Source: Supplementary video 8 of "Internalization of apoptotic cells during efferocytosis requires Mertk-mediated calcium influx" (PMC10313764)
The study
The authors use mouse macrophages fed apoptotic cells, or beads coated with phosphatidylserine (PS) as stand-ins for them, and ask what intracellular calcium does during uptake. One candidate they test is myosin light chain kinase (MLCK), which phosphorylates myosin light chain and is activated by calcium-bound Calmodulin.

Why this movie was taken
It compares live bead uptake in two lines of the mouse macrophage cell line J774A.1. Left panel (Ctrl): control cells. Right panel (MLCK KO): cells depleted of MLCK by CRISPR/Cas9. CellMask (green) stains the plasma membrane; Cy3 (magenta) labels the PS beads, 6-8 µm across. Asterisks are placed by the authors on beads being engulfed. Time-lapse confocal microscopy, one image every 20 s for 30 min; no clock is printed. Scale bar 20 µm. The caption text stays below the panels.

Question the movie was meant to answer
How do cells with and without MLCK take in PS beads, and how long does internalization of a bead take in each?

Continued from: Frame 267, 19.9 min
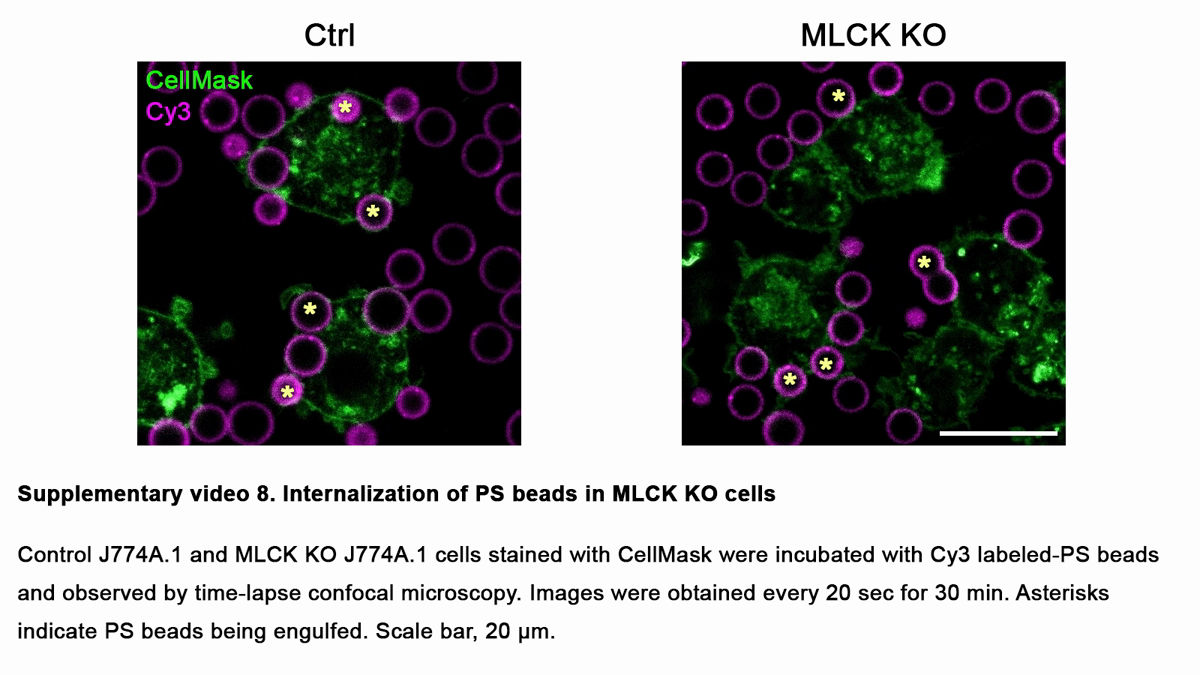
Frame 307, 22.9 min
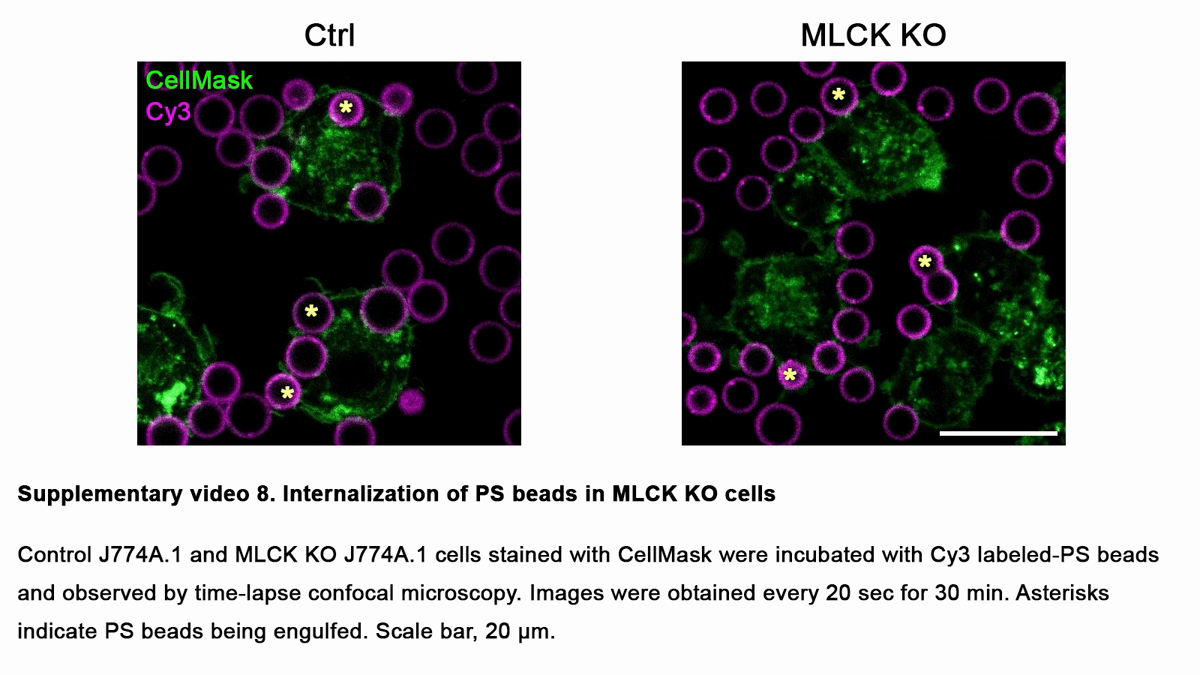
The upper control macrophage is pulling its lower bead inside. The bead moves about 2 µm inward, most visibly after 20.9 min, and ends within the cell outline with membrane across its outer side. It loses its asterisk by 22.4 min, about 10 min after marking. This links inward movement with apparent wrapping, as actomyosin traction could produce, though sealing is unresolved. The same cell's top bead stays inside the outline and remains marked.

The lower control cell's curved sheet collapses without enclosing its bead. The thin membrane between that bead's upper side and the neighbouring bead is the cell's own margin, so the bead sits in the cell's corner with its outer side still at the edge.

The first marked bead of the lower-left knockout cell loses its asterisk by 20.9 min, about 18 min after marking. Membrane runs along its outer side at that time, joining the beads on either side, so the cup lost earlier has been rebuilt and the lost mark probably means completion. The bead moves less than 1 µm in the plane, together with its neighbours, so inward pulling is not clear. The upper knockout bead, marked for about 18 min, has still not sunk in. Both waits exceed the control times, which strengthens the case for delay without MLCK.

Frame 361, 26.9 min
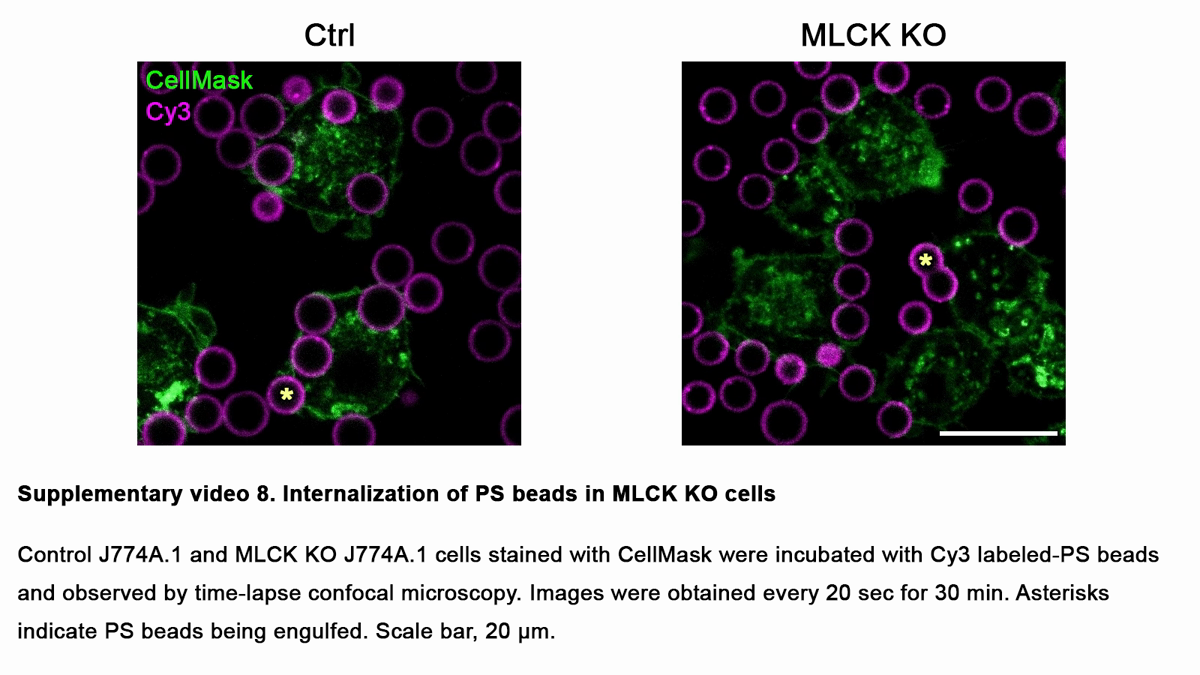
The control macrophages appear to finish two more uptakes, widening the timing gap from the knockout line. The upper cell's top bead, already inside the outline, loses its asterisk by 23.6 min, about 7 min after marking. The lower cell's upper bead follows by 25.6 min, after about 11 min, but sits at the margin with little new movement. The lower cell's first bead, unmarked since 14.7 min, creeps roughly 1 µm further inward, again suggesting slow transport after the authors' endpoint. Empty ruffles form on the upper and neighbouring cells, so protrusive activity persists.

The lower-left knockout cell now holds its first bead inside its outline: a thin membrane line runs past the bead's outer side, and the bead fades from ring to disc as it leaves the focal plane. Internalization is therefore possible without MLCK. The upper knockout bead and the second lower-left bead lose their marks only by 26.9 min, after about 22 and 18-19 min, with membrane over roughly half of each rim in this plane. If these marks denote completion, MLCK loss slows uptake rather than blocking it, perhaps because weaker myosin II contraction delays closure. Few beads and unresolved sealing limit that inference. The right-hand knockout bead remains marked after about 16 min, in direct contact with the cell but barely half covered.

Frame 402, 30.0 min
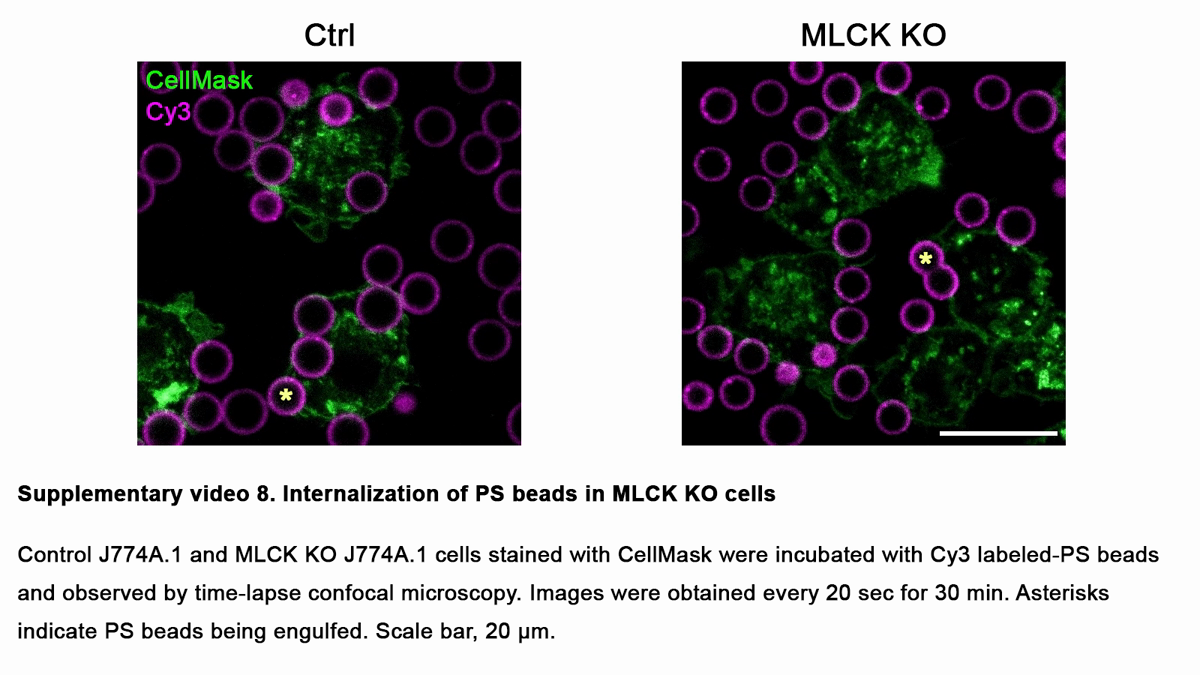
Knockout macrophages still generate local pulling or tethering forces. The right-hand cell extends a thin process past its outline from about 28.4 min, and a nearby unmarked bead then moves roughly 2 µm toward it, mostly in the last minute, while neighbouring beads hardly shift. Traction through actin-rich protrusions can therefore probably persist without MLCK, although drift is possible. The lower-left cell also sends a thin strand past a bead above it that was never marked, and a curved membrane sheet appears below its lower beads without enclosing them. Its first bead stays inside the outline. The right-hand cell's marked bead stays put about 19 min after marking, with membrane on its inner side only, so its uptake is unfinished.

The control cells move their beads little. The lower cell's last marked bead also remains unfinished after about 15 min, so control uptake is variable. By the authors' marks, four fully timed control engulfments took about 7 to 14 min, and two already marked at the start took at least about 15 min, against roughly 18 to 22 min for three knockout beads. This favours slower late engulfment without MLCK over failed capture or protrusion. The role of myosin II is inferred, and sealing was never resolved.

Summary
Macrophages hold PS beads, push membrane around them, and then close and draw in the cup. From other work, actin drives the protrusion; Calmodulin-activated MLCK can add myosin II contraction. The lower control cell wrapped its first bead by 1.7 min, but the bead stayed at the margin and lost its asterisk only by 14.7 min. Another control attempt started, lost its membrane fold and restarted (5.4-10.1 min), ending in nearly full wrapping. The upper control cell showed the clearest movement into the cell outline, about 2 µm for its top bead (17-20 min) and about 2 µm for its lower bead (about 20-22 min). Several beads whose marks were gone still sat near the margin and kept creeping in, so the authors' endpoint probably precedes deep transport.

Knockout macrophages also ruffled and held beads. One wrapped its first marked bead almost completely by 4.7 min, as fast as a control cell, but the cup then opened into a loose sheet, with little membrane left on the bead by 11.4 min. Membrane returned around the bead at about 18-21 min, its mark went, and it lay inside the cell outline by about 24 min. Two other knockout beads lost their marks at about 26.3 min with only about half of each rim covered. One control and one knockout bead remained marked at 30.0 min.

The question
The movie answers it in part. Four fully timed control beads took about 7, 10, 11 and 14 min; two already marked at 0.0 min took at least about 15 min. Three knockout beads took about 18, 18.5 and 21.5 min. The unfinished beads had waited about 15 min (control) and 19 min (knockout). Fully timed values do not overlap, but numbers are small, the first two control values are minima, mark loss may not mean completion, and sealing was not seen. Frames at 0.0-1.7 and 17.5-23.6 min show control uptake; those at 4.7, 7.8, 11.1, 20.9 and 23.9 min show a knockout cup made, lost and rebuilt. Loss of MLCK probably slows late engulfment, not capture or first wrapping. In the paper's Supplementary video 7, control bone-marrow macrophages lose marks after about 4-11 min, whereas a bead on a cell given the MLCK inhibitor ML-7 keeps its mark for about 24 min, which agrees. CellMask dims by about a third in the control panel and a fifth in the knockout, so dimming does not explain weaker knockout cups.

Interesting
First, the knockout cup that formed and then reopened suggests that MLCK helps hold or close a cup rather than start it. In other macrophages eating antibody-coated beads, myosin II inhibition left many more cups over 90% engulfed but unclosed, without a significant change in uptake [PMC8585483]. Only one bead showed this, and a cup leaving the plane could mimic part of it, so confidence is moderate for the event and low for the cause. Image many cups in three dimensions with a myosin light chain reporter, and restore MLCK.

Second, the lower control cell's first cup arose as a sheet with a gap from the bead, and a knockout cell's loop looked similar. Ruffles may therefore enclose targets without continuous receptor zippering. Confidence is moderate for the shape, low for the mechanism. Use fast volumetric imaging with actin and PIP3 reporters, comparing PS and uncoated beads.

Third, a free bead moved about 2 µm toward a thin process of a knockout cell near 30 min. Thin protrusions may pull targets by MLCK-independent means, such as actin flow or myosin activated by other kinases; MRCKβ, for instance, drives myosin II after MerTK binding in retinal pigment epithelium [PMC9485704]. Drift is possible, so confidence is low. Hold beads in an optical trap and measure force with actin, ROCK or MRCK inhibitors.

